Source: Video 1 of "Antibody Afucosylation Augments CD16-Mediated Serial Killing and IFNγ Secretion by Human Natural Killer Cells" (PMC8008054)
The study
The authors compare an ordinary IgG1 anti-CD20 antibody with a version lacking fucose (anti-CD20-AF), which binds the receptor CD16 on natural killer (NK) cells more strongly. They coat CD20-bearing human B cell lines with either antibody, add primary human NK cells from blood donors, and study how the NK cells respond.

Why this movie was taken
It is an example from the live imaging of individual NK cell-target contacts in fibronectin-coated microwells, here with targets coated with anti-CD20-AF. The line is 721.221 or Daudi; the caption does not say which. NK cells (Calcein Red-Orange) are shown in blue and target cells (Calcein Green) in green. To-Pro-3, shown in red, marks dead cells. Fluorescence is overlaid on brightfield. Single panel, an enlarged region of a well; NK cells and targets were mixed at 1:3. Confocal, 20x objective, one image every 3 min; the printed clock (read as h:min) runs from 00:00 to 01:45. No scale bar is visible in the two frames seen.

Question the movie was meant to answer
How do NK cells and antibody-coated target cells behave towards each other over time, and what becomes of each cell?

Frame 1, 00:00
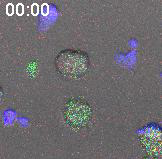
This is antibody-dependent killing by natural killer (NK) cells. Anti-CD20-AF coats the B cells by binding CD20, leaving its Fc tails outward for CD16 on the NK cell. From other work, CD16 engagement signals through ITAM adaptors (CD3ζ, FcRγ), the NK cell tightens its contact into a synapse, and it polarises lytic granules and releases perforin and granzymes. Removing fucose strengthens Fc–CD16 binding, which should lower the activation threshold but might also make detachment harder. The movie can therefore test whether contacts form, whether targets die, and whether the NK cell leaves, stays or is itself harmed. Intact cells retain calcein; To-Pro-3 enters and binds DNA once the membrane fails.

At the start, most of the partners are still apart. Two large, rounded targets near the middle have no NK cell touching them, and both hold grainy Calcein Green without a solid To-Pro-3-stained nucleus, so they are probably alive. The smaller calcein-bearing body beside them could be a small cell or a fragment. Several NK cells are elongated or lobed, as expected of cells crawling on fibronectin, though one still image cannot prove movement. One NK cell already lies against a target at the field's edge; whether that contact is lytic cannot yet be judged.

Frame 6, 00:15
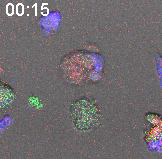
The NK cell to the side of the upper target has found it, engaged it and apparently killed it, all within about 12 minutes. It crawled over and touched the target by 00:03, then flattened against it by 00:06 and made a crescent-shaped contact by 00:09, as expected when CD16 signalling drives actin-based spreading into a synapse. The target's Calcein Green, weaker than the lower target's from the start, dropped further at 00:09 and was lost as To-Pro-3 rose, faintly at 00:12 and clearly at 00:15, so its membrane has failed. This is fast: with rituximab-coated Daudi cells in microwells, first kills took a median of 51 minutes (PMC6122987). Such speed suits perforin pores better than death-receptor killing, which usually takes longer in other work, though granule release is not visible here. The NK cell keeps its calcein and has not let go.

The untouched lower target retains calcein and excludes To-Pro-3, so death follows contact here. The target at the field's edge blebs and takes up To-Pro-3 slightly earlier, clearly by 00:12, while its NK cell moves from one side of it to the other, so that contact was probably lytic too. The small calcein-bearing body travels and changes shape, favouring a motile cell over a fragment.

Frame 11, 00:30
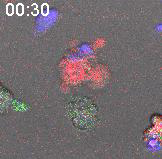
The NK cell has killed its target but not let go: it stays on the corpse for the 15 minutes after the membrane clearly failed. It shifts from the corpse's flank to its top by 00:18, rounds up by 00:24, then spreads again into a thin, stretched contact by 00:30. It therefore remains active and keeps its calcein. Antibody still on the dead membrane probably continues to engage CD16. In other work NK cells shed CD16 to detach from antibody-coated targets (PMC6122987); tight afucosylated Fc binding could delay release, but without the ordinary antibody alongside, this movie cannot show that.

The corpse's To-Pro-3 keeps rising as dye reaches more nucleic acid, and the stained body enlarges and spreads into lobes, as a leaky cell does when it swells, with stained material also around the NK cell.

The lower target, still untouched, excludes To-Pro-3, though it becomes lobed and its Calcein Green falls by roughly half. The small calcein-bearing cell and the target at the opposite edge dim much less, so bleaching alone is unlikely; early stress or a shift in focus could contribute. Another NK cell crawls in and away without engaging it. The NK cell at the field's edge also stays on its victim; a pale spot within it could be early To-Pro-3 uptake or overlapping debris.

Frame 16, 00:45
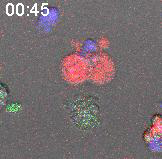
The NK cell still holds on to its dead target, now about half an hour after the membrane failed, and keeps remodelling the contact. It spreads thinly along the corpse by 00:36, then gathers its body and by 00:45 is rounded, joined to the corpse by a narrow neck at the cleft between the lobes. Spreading and retracting without leaving suggests its cytoskeleton still works while adhesion, plausibly antibody–CD16 bonds, anchors it; whether the narrowing begins detachment is unclear. It retains calcein.

The corpse's lobes fill out into two smooth, rounded bodies, both To-Pro-3-stained, one denser than the other. This continues the swelling of a leaky cell, probably as water enters and the membrane loses its cortical support.

At the field's edge, the NK cell loses its pale spot and keeps calcein, favouring overlapping debris over dye uptake. The lower target, untouched, still excludes To-Pro-3, while the free NK cell changes shape nearby without engaging it.

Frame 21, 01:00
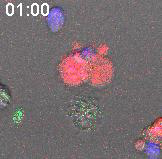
The NK cell tries to move off its dead target but is pulled back, so the narrow neck seen at 00:45 was not the start of release. At 00:48 it stretches along one corpse lobe and pushes a bulbous end past the edge, joined to the rest by a thin bridge. By 00:51 that end is gone and the cell is compact again at the cleft, where it narrows, rounds and finally flattens by 01:00. A motile front with a rear that cannot let go would produce this recoil; persistent antibody–CD16 bonds are a likely anchor. Its calcein is still present but has dimmed more than that of the free and edge NK cells, so bleaching alone does not explain it; a thin shape, overlap with the corpse or slow leakage could. Overlap with To-Pro-3-stained material leaves no clear sign of its own death.

The corpse keeps its two-lobed form, so swelling has largely stopped. At the field's edge, a second NK cell touches the To-Pro-3-stained corpse at 00:48 and is off that side by 00:51, while the original one stays and a stained bleb rounds up beside it. The untouched lower target shows weak, patchy calcein but no solid To-Pro-3 uptake, while the free NK cell rounds and then elongates without engaging a target.

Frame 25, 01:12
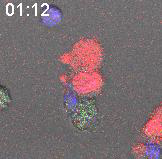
The NK cell has reached a second target without releasing the first, so strong tethering has not stopped it from moving. At 01:03 it again pushes out a rounded end, and by 01:06 it has again recoiled to the cleft, while the corpse has shifted and now rests against the lower target. The corpse then turns by roughly 45 degrees between successive images at 01:06, 01:09 and 01:12, its lobes and small bleb keeping their order and the NK cell swinging with it from the top to the side. By 01:12 the NK cell lies against the lower target, with a thin strand still reaching back to the corpse. Traction by the NK cell probably moves and turns its anchored victim, though loosening of the corpse from the fibronectin may have helped.

The lower target keeps patchy calcein and excludes To-Pro-3 although the corpse has been touching it, so contact with dead material alone has not opened its membrane. It looks narrower, but the NK contact is too new to call lytic, and an earlier touch by a thin process would be hidden. The small calcein-bearing cell loses its signal by 01:06, leaving a faint, brief To-Pro-3 trace: perhaps membrane failure without visible NK contact, or departure from focus. The edge NK cell stays attached to its victim.

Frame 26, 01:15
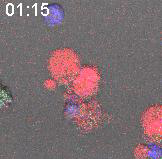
The NK cell appears to have killed its second target while still joined to the first, making it a serial killer that did not have to let go. Within 3 minutes of the first frame showing contact, the lower target has lost nearly all its Calcein Green and filled with weak, speckled To-Pro-3, so its membrane has just failed. The first kill took about 9 minutes from touch to faint dye. A faster second kill is not the usual pattern: in other work repeated CD16 stimulation lowers perforin release, and later kills of rituximab-coated cells tended to be slower than first kills (PMC6122987). This target had already become lobed and lost calcein beforehand, so it may have been weakened, and contact could have begun unseen before 01:12 because the corpse with its NK cell was already beside it.

A stained strand still links the NK cell to the first corpse, whose lobes have swung again, consistent with continued pulling through the tether. The NK cell's own calcein is paler, with To-Pro-3 speckle at the corpse end: overlapping debris or early damage, not yet separable. The calcein-bearing target at the opposite edge, with no NK cell visible against it, remains unstained by To-Pro-3 overall.

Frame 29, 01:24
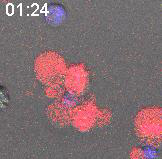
The second target's death is now beyond doubt: To-Pro-3 fills its body by 01:18, as a leaky membrane lets dye reach its nucleic acid. The dying cell bulges into a stained bleb on the side away from the NK cell by 01:18, and a paler, grainy lobe appears on the NK side by 01:21. This second corpse therefore also blebs and swells after lysis.

The NK cell stays with its victims, ending wedged between them. At 01:18 it is compact on the second target's flank with clear calcein, and the strand to the first corpse is hard to see; by 01:24 it touches both corpses. Its calcein area shrinks and mixes with To-Pro-3. Overlapping corpse material could explain this, but the pale lobe formed close to where the NK cell had been and might be its own leaking body, so its survival is uncertain.

By contrast, the edge NK cell keeps its calcein and its victim, and the unengaged NK cell remains rounded and unstained by To-Pro-3.

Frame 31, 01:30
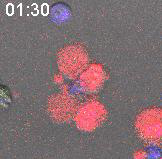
The NK cell is probably still alive and holding two victims at once. Its calcein stands out from the surrounding To-Pro-3 at 01:27 and persists at 01:30, so its membrane still retains dye. This weakens my 01:24 suggestion that the pale lobe was its own leaking body: that lobe rounds out beside the second corpse while the NK cell stays distinct.

The second corpse thus comes to resemble the first, with a dense To-Pro-3 body joined to a paler balloon. The dense part is probably nuclear DNA and the balloon swollen, leaky membrane holding less nucleic acid. Its opposite bleb merges into the outline, or turns out of view. The first corpse shifts and turns between 01:27 and 01:30, while the second barely moves; pulling by the wedged NK cell could explain this, as could loose attachment.

The edge NK cell keeps its grip. The calcein-bearing target at the opposite edge still has no distinct NK cell against it and remains unstained by To-Pro-3.

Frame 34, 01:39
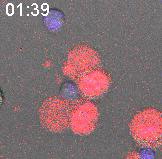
The NK cell rounds up between its two victims, and its health is again in doubt. It is stretched at 01:33, broad at 01:36 and a smooth, sharply outlined ball by 01:39, with Calcein Red-Orange down to less than half of its early brightness. The other two NK cells have lost far less, so bleaching alone does not explain the fading; slow leakage through early damage or a shift in focus could. Without solid To-Pro-3 uptake it cannot be called dead, and rounding also fits a cell that has relaxed its spreading.

The NK cell stays beside the second corpse and still touches the first, which swings relative to both, suggesting a looser hold or weak attachment to the fibronectin. The second corpse's pale balloon enlarges slightly while its dense body does not, consistent with continued water entry. A small stained fragment now lies clear of the first corpse, probably shed from a bleb.

The opposite calcein-bearing target is only partly in view and shows no clear To-Pro-3. The edge NK cell remains bright and attached.

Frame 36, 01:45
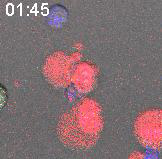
The NK cell ends the movie still holding its first victim while its grip on the second loosens. It is rounded between both corpses until 01:42, but by 01:45 it is small and irregular, tucked into the first corpse's cleft. A gap has opened to the second corpse, perhaps crossed by a thin process. The first corpse's pale lobe and bleb have swapped sides, so it probably rolled over, driven by NK-cell pulling or simply by weak attachment.

The NK cell's calcein is patchy and no brighter than at 01:39, and it now fills a smaller area, so slow leakage remains possible; shrinkage or partial hiding by the corpse could also explain the loss. A To-Pro-3 speck at its tip could be corpse debris or early damage. Without solid nuclear staining, its death is not shown.

The edge NK cell also keeps calcein and its victim. The target at the opposite edge, with no NK cell visible against it, retains Calcein Green. Prolonged attachment thus still allowed one NK cell two apparent kills, though whether afucosylation caused it needs the ordinary antibody for comparison.

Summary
NK cells use CD16 to recognise anti-CD20-AF on B cells, form a contact and kill, most likely with perforin and granzymes, although granule release is not visible here. One NK cell touches its first target by 00:03 and spreads against it by 00:09. The target lets in To-Pro-3 faintly at 00:12 and clearly at 00:15. The NK cell then stays on the corpse, repeatedly stretching away and recoiling (00:48–01:06), as though its motile front works but its rear is anchored, plausibly by antibody–CD16 bonds. The corpse comes to rest against the lower target at 01:06 and turns with the NK cell, which touches that target, still tethered, by 01:12. The target loses its calcein and takes up To-Pro-3 at 01:15, and is strongly stained by 01:18. Both corpses swell into a dense body and a paler balloon. The NK cell sits between them until 01:42, then loosens from the second but remains on the first at 01:45. At the field's edge, another NK cell also stays on a target that had clearly taken up dye by 00:12.

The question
The movie answers this partly. Target fate is clear: all three targets with sustained NK contact died (00:12–00:15, 01:12–01:18, and the edge pair by 00:12). The lower target excluded To-Pro-3 until the NK cell was seen to touch it, even with the corpse already against it, and the opposite-edge target, without a visible NK contact, kept calcein to 01:45. NK behaviour is also clear: both killers stayed on their first victims, and one apparently killed again without detaching. NK fate is less certain. The edge NK cell retains calcein, and the unengaged one shows no To-Pro-3, but the central killer loses more than half its calcein brightness, well beyond the other two, and ends small and patchy without solid To-Pro-3: neither clearly healthy nor dead. The effect of fucose removal cannot be judged from this movie. In one companion movie with the ordinary antibody, two targets touched by an NK cell by 00:24 took up dye only after more than two hours, but single examples chosen for display do not measure the difference.

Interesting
1. The NK cell apparently kills again while tethered (00:48–01:15), and its first corpse shifts and turns with it. Serial killing may not require release, and corpses may be dragged towards new targets; in a companion movie of a second kill without detachment (antibody not stated), an NK cell and its attached corpse travel together across the field to a second target. I am confident of the attachment, less so of the pulling here. CD16 shedding normally helps NK cells detach from antibody-coated targets, and blocking it prolongs contact and raises NK death (PMC6122987), so weak shedding relative to binding could explain the anchor. Blocking CD16 or its shedding, or inhibiting actin after the first kill, would test the anchor and the traction.

2. The second target admits dye within about 3 minutes of the first frame showing contact, against about 9 for the first. This runs against other work, where repeated CD16 stimulation lowered perforin release and later kills tended to be slower (PMC6122987). The target had already become lobed and lost calcein faster than bleaching explains, and an earlier touch beside the corpse could be hidden, so confidence in a truly faster kill is low. Faster imaging with a granule marker or degranulation reporter across many first and second kills would test it.

3. Both central corpses form a dense To-Pro-3 body beside a paler balloon. This probably reflects nuclear DNA next to water-swollen membrane; confidence is moderate. Nuclear and membrane labels, and osmotic protectants such as large dextrans, could test it, while caspase reporters would show whether apoptosis contributes.

